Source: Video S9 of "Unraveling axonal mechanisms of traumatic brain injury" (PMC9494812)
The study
The authors grow human neurons, derived from H9 embryonic stem cell neural stem cells, in microfluidic chambers. A syringe pump drives fluid through a channel crossing the axons, which stresses them mechanically. They study the immediate response of axon structure, calcium, protein phosphorylation and transport.

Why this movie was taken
It belongs to the axonal transport experiments, in which cargo was filmed before, during and after injury (usual injury flow 100 µL/min for 90 s, with slow basal flow otherwise). It is a close-up of a stretch of axon with a swelling, a local widening of the shaft. Neurons were transduced with lentiviral APP-GFP, which labels APP-carrying vesicles. Single panel, live confocal imaging, 63x objective, 489 nm laser. The blue-to-green-to-yellow colours look like an intensity scale for the single GFP signal, but the paper does not say so. Stated rate 2 fps; printed clock 0 to 364 s; scale bar 5 µm. The times when injury flow starts and stops are not marked in the frames supplied, nor is the direction of the cell body.

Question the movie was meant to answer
How do APP-GFP particles behave over time in and around an axonal swelling?

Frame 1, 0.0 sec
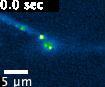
This is a short stretch of human axon, a cable that makes little of its own membrane protein and depends on delivery from the cell body. APP, a transmembrane protein, leaves the Golgi in vesicles that kinesin-1 carries outward along microtubules, while dynein brings APP-containing endosomes and other organelles back. In other neurons these carriers typically run at around a micrometre per second or faster, with pauses and reversals. Where microtubules are broken or disordered, cargo can stall, which is why APP build-up marks injured axons in brain trauma pathology. The experiment asks whether a swelling traps these carriers or lets them through as flow stresses the axon.

The swelling is already present at time zero: dim APP-GFP signal widens from a narrow shaft into a patch roughly 3 µm across. It holds a bright particle touching a dimmer one, with another bright particle at its neck and a fainter one about 4 µm farther along the shaft. Each spot could be one large carrier or several unresolved vesicles. Cargo is therefore concentrated here, but one frame cannot separate stalled from passing particles. The shaft beyond the swelling is barely detectable, either because it is thinner and holds less APP or because it leaves the focal plane.

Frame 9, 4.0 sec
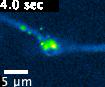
One APP carrier probably enters the swelling from its neck, joining a packed cluster of which most was probably there already. The bright neck carrier advances about 1.1 µm to the swelling's edge by 1 s, and by 2 s a carrier of similar brightness lies about 1.5 µm farther in, on the far side of the cluster. Both steps fit fast motor transport, which in other neurons carries APP at about 1 to 9 µm/s outward and 1 to 5 µm/s back (PMC3889811). Refocusing at 2 s leaves the second step less certain than the first.

Within those 2 s two touching spots become a bright cluster, about 3 µm across by 4 s, too much to be supplied by the few particles on the adjoining shaft. The dim far shaft brightens as well, so the axon has most likely moved into focus, perhaps pushed by flow. The particle on the shaft about 4 µm away stays almost in place, so it is paused or tethered while its neighbour moves. Faint signal now outlines the swelling beyond the cluster, perhaps APP in its surface membrane.

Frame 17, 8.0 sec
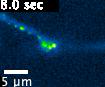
The swelling holds on to its APP carriers over these 4 s rather than emptying. Its brightest carrier, or tight group of carriers, stays within about 0.25 µm on the side away from the particle-bearing shaft, far less than a motor run would cover, so it is probably stalled or tethered. The cluster around it shrinks to a chain of three or four spots, most of the loss coming by 6 s. Few carriers appear on either shaft to account for a mass exit, and the far shaft and swelling outline dim together, so the swelling has more likely moved partly out of focus again.

The carrier on the adjoining shaft also stays put, within about 0.2 µm once its shaft is sharp from 5 s, so it is still paused. Faint spots beside it and at the neck keep roughly the same places; the neck spot is brightest at 5 s, then dimmer. Even second by second, no clear entry or exit is seen.

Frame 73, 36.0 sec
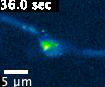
The swelling keeps a store of APP carriers on its particle-bearing side while cargo inside it redistributes. A bright carrier, or tight group, stands out there by 18 s and stays in about the same part of the swelling through 36 s, so it is probably held. The bright carrier on the opposite side steps about 0.8 µm between 12 and 13 s, holds its new place until 19 s and is no longer distinct by 21 s. It is therefore held only for seconds at a time, unless it just left focus. No bright carrier is seen on the far shaft, so exit that way is unsupported.

The paused shaft carrier resumes transport: it moves roughly 1.7 µm toward the swelling between 24 and 28 s, then edges to the neck by 34 s, perhaps short motor runs with pauses. A smaller carrier follows it. At 35 and 36 s the neck carrier is faint but still roughly in place as its shaft softens, so it has more likely defocused than entered.

Between 30 and 36 s the far shaft swings sideways about 0.6 µm while the other shaft hardly moves, so the axon is bending, possibly under fluid drag.

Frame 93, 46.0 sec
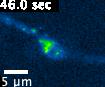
The swelling keeps holding its APP store while the axon bends around it. From 36 to 46 s the far shaft shifts sideways by about 1.3 µm and the swelling tilts with it, whereas the particle-bearing shaft hardly moves. The cluster's brightest part shifts about 0.7 µm in the same direction, so much of that motion is probably the axon carrying its cargo rather than motor transport.

The carrier that advanced along the particle-bearing shaft is bright again near the neck by 38 s and stays within about 0.4 µm through 46 s, with the fainter one that followed it parked about 2 µm behind. Carriers are therefore pausing before the swelling, perhaps where microtubule tracks are disturbed.

Cargo on the far side seems more mobile: a carrier shifts about 1 µm from 38 to 40 s, partly with the tilt, then fades. A spot there at 46 s may be the same one refocused. No exit is visible.

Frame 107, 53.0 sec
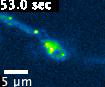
The swelling still holds its APP store, and more cargo gathers on the particle-bearing side. The neck carrier fades at 48 s, sharpens by 50 s and is much brighter at 53 s, yet it shifts only about 0.5 µm toward the swelling, much as the swelling itself does. It therefore seems parked at the entrance. The carrier trailing it disappears by 50 s and may have joined it, though refocusing could also explain the brightening.

About 6 µm behind the neck, two carriers stand out side by side across the shaft at 53 s, where only a faint spot was seen a second earlier. They probably arrived by fast transport, perhaps on separate microtubules.

Inside, the far-side carrier moves about 1 µm in one second, then wanders near that edge without leaving. The cluster narrows at 50 s, then extends along one side, around an APP-poor pocket, possibly an organelle that excludes these vesicles. The far shaft stays faint, with no visible exit.

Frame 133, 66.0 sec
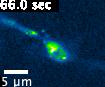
APP carriers keep queuing short of the swelling, while those inside move locally without an evident way out. The bright neck carrier never completes entry: it ends about 0.5 µm back from where it was as the swelling shifts slightly the other way, so it is probably tied to the shaft rather than to the swelling. It sits where the shaft tapers to a thin, dim neck. Narrowing or disturbed microtubules there could slow entry.

Farther back, the side-by-side pair breaks up within a second. By 54 s a bright carrier stands about 2.5 µm behind the neck carrier, and by 56 s cargo lies about 2 µm behind it, where fainter spots persist. At least one of the pair has therefore probably run some 3 µm toward the swelling and joined the queue.

Inside, the main cluster stays on the particle-bearing side. The APP-poor pocket persists for 13 s, which supports a real excluding structure, such as an organelle. Carriers shift around its far rim: two show at 55 s, and the bright one moves about 0.7 µm between 64 and 66 s. This looks like short movements in a confined space, partly carried by the swelling's own motion.

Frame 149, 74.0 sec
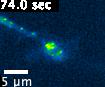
APP carriers now line up along the particle-bearing shaft, while the one at the neck still does not enter the swelling. That carrier stays within about 0.3 µm for 8 s, which supports tethering to the shaft, although it dims and the faint cargo behind it disappears. By 74 s three more carriers sit behind it at intervals of roughly 1.5 to 2.5 µm. The middle one was not distinct 2 s earlier, so it probably arrived by motor transport. The farthest may have advanced about 1 µm toward the swelling, while the remaining one lies where faint signal has persisted since 66 s, so not all are new arrivals.

Inside, the main cluster holds its place but resolves into several spots, as expected of separate carriers packed together. Cargo at the far rim redistributes: the bright carrier is gone by 68 s and two patches appear closer in by 70 s, then dim. The far shaft fades too, so focus probably contributes. The APP-poor region persists but its rim breaks up, making a single enclosed organelle less certain. No exit is visible.

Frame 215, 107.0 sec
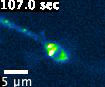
The cargo parked at the neck finally moves into the swelling, and more follows. From 80 s signal creeps from the parking place toward the swelling, about 2.5 µm by 91 s, averaging 0.2 µm/s, and is gone from the neck at 92 s. If it is one carrier, its tether gave way after about 40 s and it joined the store. Two smaller carriers then pass the same place without a long stop: one covers about 1.9 µm between 95 and 97 s, the next about 2.6 µm between 98 and 100 s, and each disappears at the swelling's edge. Their speeds, about 1 µm/s, fit motor transport, so the neck slows some cargo but does not shut.

Inside, the main cluster sharpens into two very bright lobes by 102 s and looks brightest at 107 s. The adjoining shaft is unchanged at 102 to 104 s, which favours local regrouping then; by 107 s the shaft brightens too, and the whole swelling is no brighter than around 60 s, so the peak does not show net build-up. The far-side pool dims at 85 s and recovers, probably partly through focus.

An APP-poor band again separates the two pools from 90 s onward, strengthening the case for an excluding structure. No exit is visible.

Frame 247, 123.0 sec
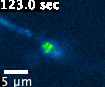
The swelling keeps its packed APP carriers until at least 121 s while single carriers still arrive. On the particle-bearing shaft a small carrier advances about 2.9 µm between 113 and 117 s, averaging 0.7 µm/s, reaches the swelling's edge and is lost against it, so it probably enters. Another signal stays about 4 µm from the swelling, shifting under 1 µm, until a bright spot moves on from there at 119 s. A small spot beside the shaft recurs in one place, perhaps cargo in a thin side process.

Inside, the lowest carrier of the main cluster separates as a distinct spot by 112 s, sits slightly apart, then lies closer to its neighbours by 120 s, as expected of confined or tethered cargo rather than a long motor run. The APP-poor band lasts to 120 s with cargo on both sides, which further supports an excluding structure.

By 123 s the swelling shifts about 0.7 µm and dims abruptly as the entrance shaft fades; the far shaft was already too faint to judge. The swelling had stayed displaced since about 55 s, so whatever was pushing the axon has probably eased. Defocus is likelier than emptying.

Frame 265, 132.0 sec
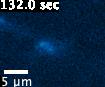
The swelling moves as a unit while keeping its densest APP carriers. Between 123 and 128 s it draws about 0.9 µm toward the particle-bearing shaft, most of it by 126 s, then holds still until 130 s. That shaft barely moves, so the gap at the neck narrows. A fainter far-side carrier travels with the main cluster, staying about 2 µm from it, so the axon is probably carrying its cargo as it bends or recoils rather than motors moving it.

The cluster loses its lower lobe by 124 s and looks like a compact group under 2 µm across by 128 s, though it slightly regains brightness and spread by 130 s. The APP-poor band is no longer clear. Tilting of the swelling could explain both. The shaft shows no clear arrivals or departures.

By 132 s swelling and shaft blur and dim together within 2 s. No carriers stream out, so the axon has almost certainly left the focal plane, perhaps displaced by changing flow, and its store cannot be judged.

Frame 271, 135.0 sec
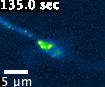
The swelling kept its APP store through the loss of focus. Swelling and shaft sharpen together over 3 s, with the main cluster going from one bright spot at 133 s to two lobes at 134 s and at least three spots across about 3 µm by 135 s. New cargo could hardly arrive and pack there that fast, so these are mostly resident carriers returning to focus as the axon moves back, probably under changing fluid drag. This also suggests that the compact cluster at 128 s reflected tilt or focus rather than carriers leaving.

A dimmer pool reappears about 2 µm away on the far side, separated from the main cluster by an APP-poor gap. The two-pool arrangement has therefore survived, consistent with an excluding structure between them.

Several small carriers become distinct along the particle-bearing shaft by 135 s, two of them just short of the neck. Cargo still occupies the approach, but whether it is paused or moving cannot be judged yet. No exit is visible along the far shaft, which remains undetectable.

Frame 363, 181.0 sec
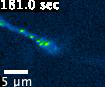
APP cargo on the approach moves both ways while one carrier becomes fixed at the entrance. A carrier moves in along the shaft between 147 and 153 s at about 0.7 µm/s. Bright cargo then lies at the neck at 155 to 156 s and settles about 2 µm short of the cluster by 157 s, drawing back nearly 1 µm. It is most likely this arrival, though cargo backing out of the swelling is possible. It keeps that place, with a brief loss as the axon blurs at 164 to 165 s, until 181 s, supporting tethering or a local obstacle.

Behind it another carrier steps away, returns, then from 168 s travels back along the shaft for about 4 µm in 10 s. This is a clear reversal, perhaps dynein and kinesin competing, and shows that not all cargo presses on toward the swelling. At 180 to 181 s a fresh carrier runs inward at about 1.9 µm/s.

The swelling dims from 150 s while the shaft stays sharp, so it has probably tilted. Its cluster recovers by 155 s, is compact at 166 s and is about three dimmer spots by 181 s; tilt and redistribution cannot be separated. The far pool fades to faint signal. The far shaft shows no carriers leaving.

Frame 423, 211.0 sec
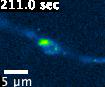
APP carriers run past a tethered one and enter the swelling. The carrier parked at the entrance shifts less than about 0.3 µm from 181 to 209 s, clear evidence of tethering. Yet another approaches, passes it at 184 s and reaches the cluster by 187 s. A brighter one stands about 5 µm behind the parked carrier at 196 s, lies beside it at 197 s, is beyond it at 198 s and is lost against the cluster at 199 s, averaging about 3 µm/s. In other neurons APP vesicles travel at such speeds (PMC3889811). The parked carrier therefore does not block the axon; cargo probably passes on other microtubules in the same bundle.

The main cluster brightens by 195 to 198 s, but the far shaft brightens with it, so focus contributes and added cargo cannot be measured. A far-side carrier also reappears about 2.5 µm away.

By 211 s the parked carrier is lost as its shaft blurs, probably by tilting out of focus. The far shaft sharpens, revealing a faint spot just beyond the swelling and another about 8 µm out. APP cargo does occupy that side, but exit is not shown here.

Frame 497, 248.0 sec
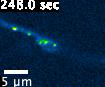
One APP carrier crosses the whole swelling, so cargo can pass it. A bright carrier comes down the entrance shaft from 217 s, overtakes the parked carrier at 222 to 223 s and lies over the main cluster at 224 s, making it look brightest. It is on the far rim at 225 to 226 s and faintly at the exit taper at 227 to 228 s. Inside it travels at about 1 to 2 µm/s, fast motor transport, so at least one microtubule route runs through. It lingers at the taper until 230 s, fading as the shaft there leaves focus; from 232 s a blurred carrier, probably the same one, moves outward along the far shaft at about 0.7 µm/s.

The store and the parked carrier do not follow. The main cluster keeps its place, and the entrance carrier shifts less than about 0.3 µm from 216 to 240 s, disappears as its shaft blurs at 242 s and is back by 245 s. A carrier at the lower far rim stays through 231 s, and an APP-poor pocket is visible again inside that rim.

By 248 s another bright carrier is about 3 µm behind the entrance one, where the shaft was empty at 236 s, and one has appeared at the upper far rim.

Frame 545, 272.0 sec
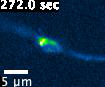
Another APP carrier runs into and across the store while the entrance carrier stays tethered. The bright carrier seen behind the entrance at 248 s reaches the parked one at 249 to 250 s, passes it, is at the cluster's upper edge at 251 s and on its far side at 252 s: about 8 µm in 4 s, or 2 µm/s. It fades at the far rim by 253 s, and whether it left cannot be told because the far shaft is out of focus. The entrance carrier then dims by 260 s without shifting more than about 0.3 µm, which fits a tethered carrier leaving focus, though loss of some cargo is possible.

Inside, a small carrier on the cluster's entrance side stays within roughly 0.5 µm from 252 s to about 270 s, so it is probably trapped while others pass within a micrometre or two.

A further carrier, blurred, approaches from 269 s at about 2 µm/s, touches the swelling at 271 s and merges with the cluster at 272 s, which brightens sharply. Some of that is delivery, but the axon tilts too: the entrance shaft blurs while the far shaft sharpens, so the gain cannot be assigned. The far shaft, now clearer, carries diffuse APP but no distinct carriers.

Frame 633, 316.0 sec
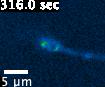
APP carriers now leave the swelling by the far shaft, all moving the same way. One appears about 4 µm out at 279 s and runs outward at 1.3 to 2.1 µm/s to the edge of view by 282 s. Where it came from is not seen.

The clearest departure starts in the store. A bright carrier at the cluster's lower edge at 288 s shifts inward to 292 s, fainter cargo continues around the lower side of the APP-poor pocket from 293 s, and a carrier emerges at the exit at 298 s. It moves out at about 0.7 µm/s. A second carrier, seen just outside the swelling at 302 s and perhaps split from the bright far-rim spot at 301 s, follows at about 1.5 µm/s and catches it at 304 to 305 s. Both are the bright pair near 9 µm at 307 to 308 s. Two fainter carriers trail them at 308 s, and at least two more travel outward at 312 to 315 s. Stored cargo is therefore not all immobile, and motors can carry some of it on.

Most of the store stays put: the main cluster persists, and the far-rim carrier beside it holds its place from 284 to 300 s. By 316 s the cluster dims and the entrance shaft disappears, while a far-rim carrier and the far shaft remain visible, so tilt is likelier than emptying.

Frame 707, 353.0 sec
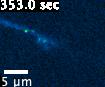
APP cargo keeps streaming through the swelling although its store stays. A blurred carrier enters from the near shaft between 321 and 325 s and brightens the cluster. The next probably crosses completely: it is on the entrance shaft at 326 s, at the neck at 327 s, just past the cluster at 328 s, at the far rim at 329 s, at the exit at 330 s, and about 2 and then 5 µm out at 331 and 332 s. If it is one carrier, it averages about 2.4 µm/s, slowing only beside the cluster. Others run outward ahead of it at 328 to 330 s, and again at 344 to 346 s after one stands at the exit at 342 s. Microtubule routes past the stalled cargo must therefore be usable.

The store remains on the entrance side. The cluster is bright again by 322 s, confirming that the dimming at 316 s was mostly tilt, and it is still bright at 352 s between spells of blur. The axon rocks, probably under fluid drag: the far shaft is sharp at 347 s, the entrance shaft at 353 s. In that last plane only a few small, dim carriers are distinct, but this follows the bright cluster by one second, so the store has left focus rather than emptied. A bright carrier stands about 3 µm short of the swelling, with a fainter one ahead of it.

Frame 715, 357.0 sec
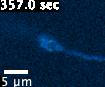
The swelling still holds its dense APP store while the axon rocks through the focal plane, probably under fluid drag. The entrance-side cluster is bright again by 354 s, too soon for so much cargo to be delivered, and stays bright at 355 s. It then dims by 356 to 357 s as the entrance shaft vanishes and the far shaft sharpens, so the cluster apparently occupies only part of the swelling's depth. The bright carrier on the approach is lost as its shaft blurs, so entry cannot be claimed.

A small carrier at the cluster's edge stays within about 0.5 µm from 354 to 356 s, consistent with local confinement. By 357 s APP signal outlines a pocket roughly 2 µm across, with brighter spots on opposite sides, again favouring an excluding structure such as an organelle or vacuole. The far shaft carries mostly diffuse APP, with no visible outflow in these few seconds.

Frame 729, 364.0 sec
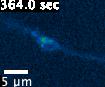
APP carriers go on leaving along the far shaft, while the swelling keeps most of its store. At 358 s a bright carrier sits at the exit end. The shaft is too faint to follow at 359 to 360 s, but at 361 s a bright carrier stands about 10 µm out at the edge of view; if it is the same one, it averaged about 3 µm/s. A second, fainter carrier appears about 5 to 6 µm out at 362 s and lies some 2.7 µm farther by 363 s, again motor transport away from the swelling. It must be a different carrier from the one at 361 s, which was already farther out. By 364 s it has left view or defocused.

The dense cluster is again evident by 359 s as the entrance side refocuses. A carrier about 2 µm short of it stays within roughly 0.2 µm through 364 s, probably tethered; it and the cluster dim together, probably through focus.

Overall, the swelling acts as a leaky trap: much cargo stalls in or before it, while other carriers run through at normal motor speeds and some stored cargo probably leaves. Whether flow injury caused this cannot be told from this movie.

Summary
An axon relies on motors moving along microtubules to supply distant membrane proteins such as APP. Here an already swollen stretch of axon holds a store of APP carriers while others run past or through it. The dense cluster becomes clear by 4 s, too fast for delivery, so most of it was probably there already, and it stays on the entrance side throughout. One carrier parks just before the swelling at about 38–80 s, then creeps in by 92 s; another holds nearly the same place from 157 s to about 250 s. Carriers nevertheless overtake the second one and enter at 1–3 µm/s (184–187, 197–199, 222–224, 250–252 s). One crosses the swelling at 223–228 s and probably continues along the far shaft from 232 s; another probably crosses completely at 326–332 s. From 279 s carriers repeatedly leave along the far shaft (279–282, 298–308, 312–315, 344–346, 362–363 s), at least one apparently from the store. The axon is pushed sideways from about 30 s and recoils at 121–126 s, then rocks in and out of focus; the cluster returns within seconds at 135 and 354 s, so those dimmings were not emptying.

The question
The movie answers this well for single carriers. In the swelling, APP-GFP particles behave in two ways: many stay confined for minutes, and others pass within seconds at speeds reported for APP in other neurons, about 1–9 µm/s outward and 1–5 µm/s back (PMC3889811). So the swelling traps cargo without closing the axon. In stretched human neurons, by contrast, APP transport was seen to cease after mild injury (PMC9580075). Every far-shaft carrier that can be followed moves away from the swelling, and fast runs on the near shaft go toward it; one slower carrier backs away at 168–178 s. This bias suggests outward transport from the cell body, but the cell-body direction is not known. Positions one second apart leave some identities uncertain. Net accumulation cannot be measured, because tilt, focus and probably bleaching alter the signal. Injury flow is not marked, and the axon shifts only a few micrometres, whereas companion movies of injured axons show bowing by tens, so the movie cannot show whether flow caused the swelling.

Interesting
1. A carrier stays fixed before the swelling for about 95 s while others overtake it within a second or two. It may be tethered to actin or a docked organelle, or sit on a broken microtubule beside intact ones. I am confident about the overtaking, not about the cause. Co-imaging microtubules, actin and APP, then checking the site by correlative electron microscopy, would test this.

2. An APP-poor pocket, roughly 2 µm across at 357 s, recurs among the carriers (53, 90–120, 224–248, 357 s), and passing cargo skirts it. It could be a vacuole, mitochondria or disorganised cytoskeleton; a hollow seen because carriers line the membrane is also possible. My confidence is moderate that it is real, low about its identity. Mitochondrial, lysosomal and membrane dyes with fast z-stacks would help.

3. The main store stays at the entrance side while moving carriers run along its edge. The stored and moving carriers may differ, for example endosomes against fresh secretory vesicles, or may simply lie on and off the surviving microtubules. One apparent release at 288–298 s suggests the pools exchange. My confidence is moderate for two behaviours, low for two compartments. Photoactivating APP in the store and tracking it in 3D, alongside Rab5 or Rab7 markers, would distinguish these.

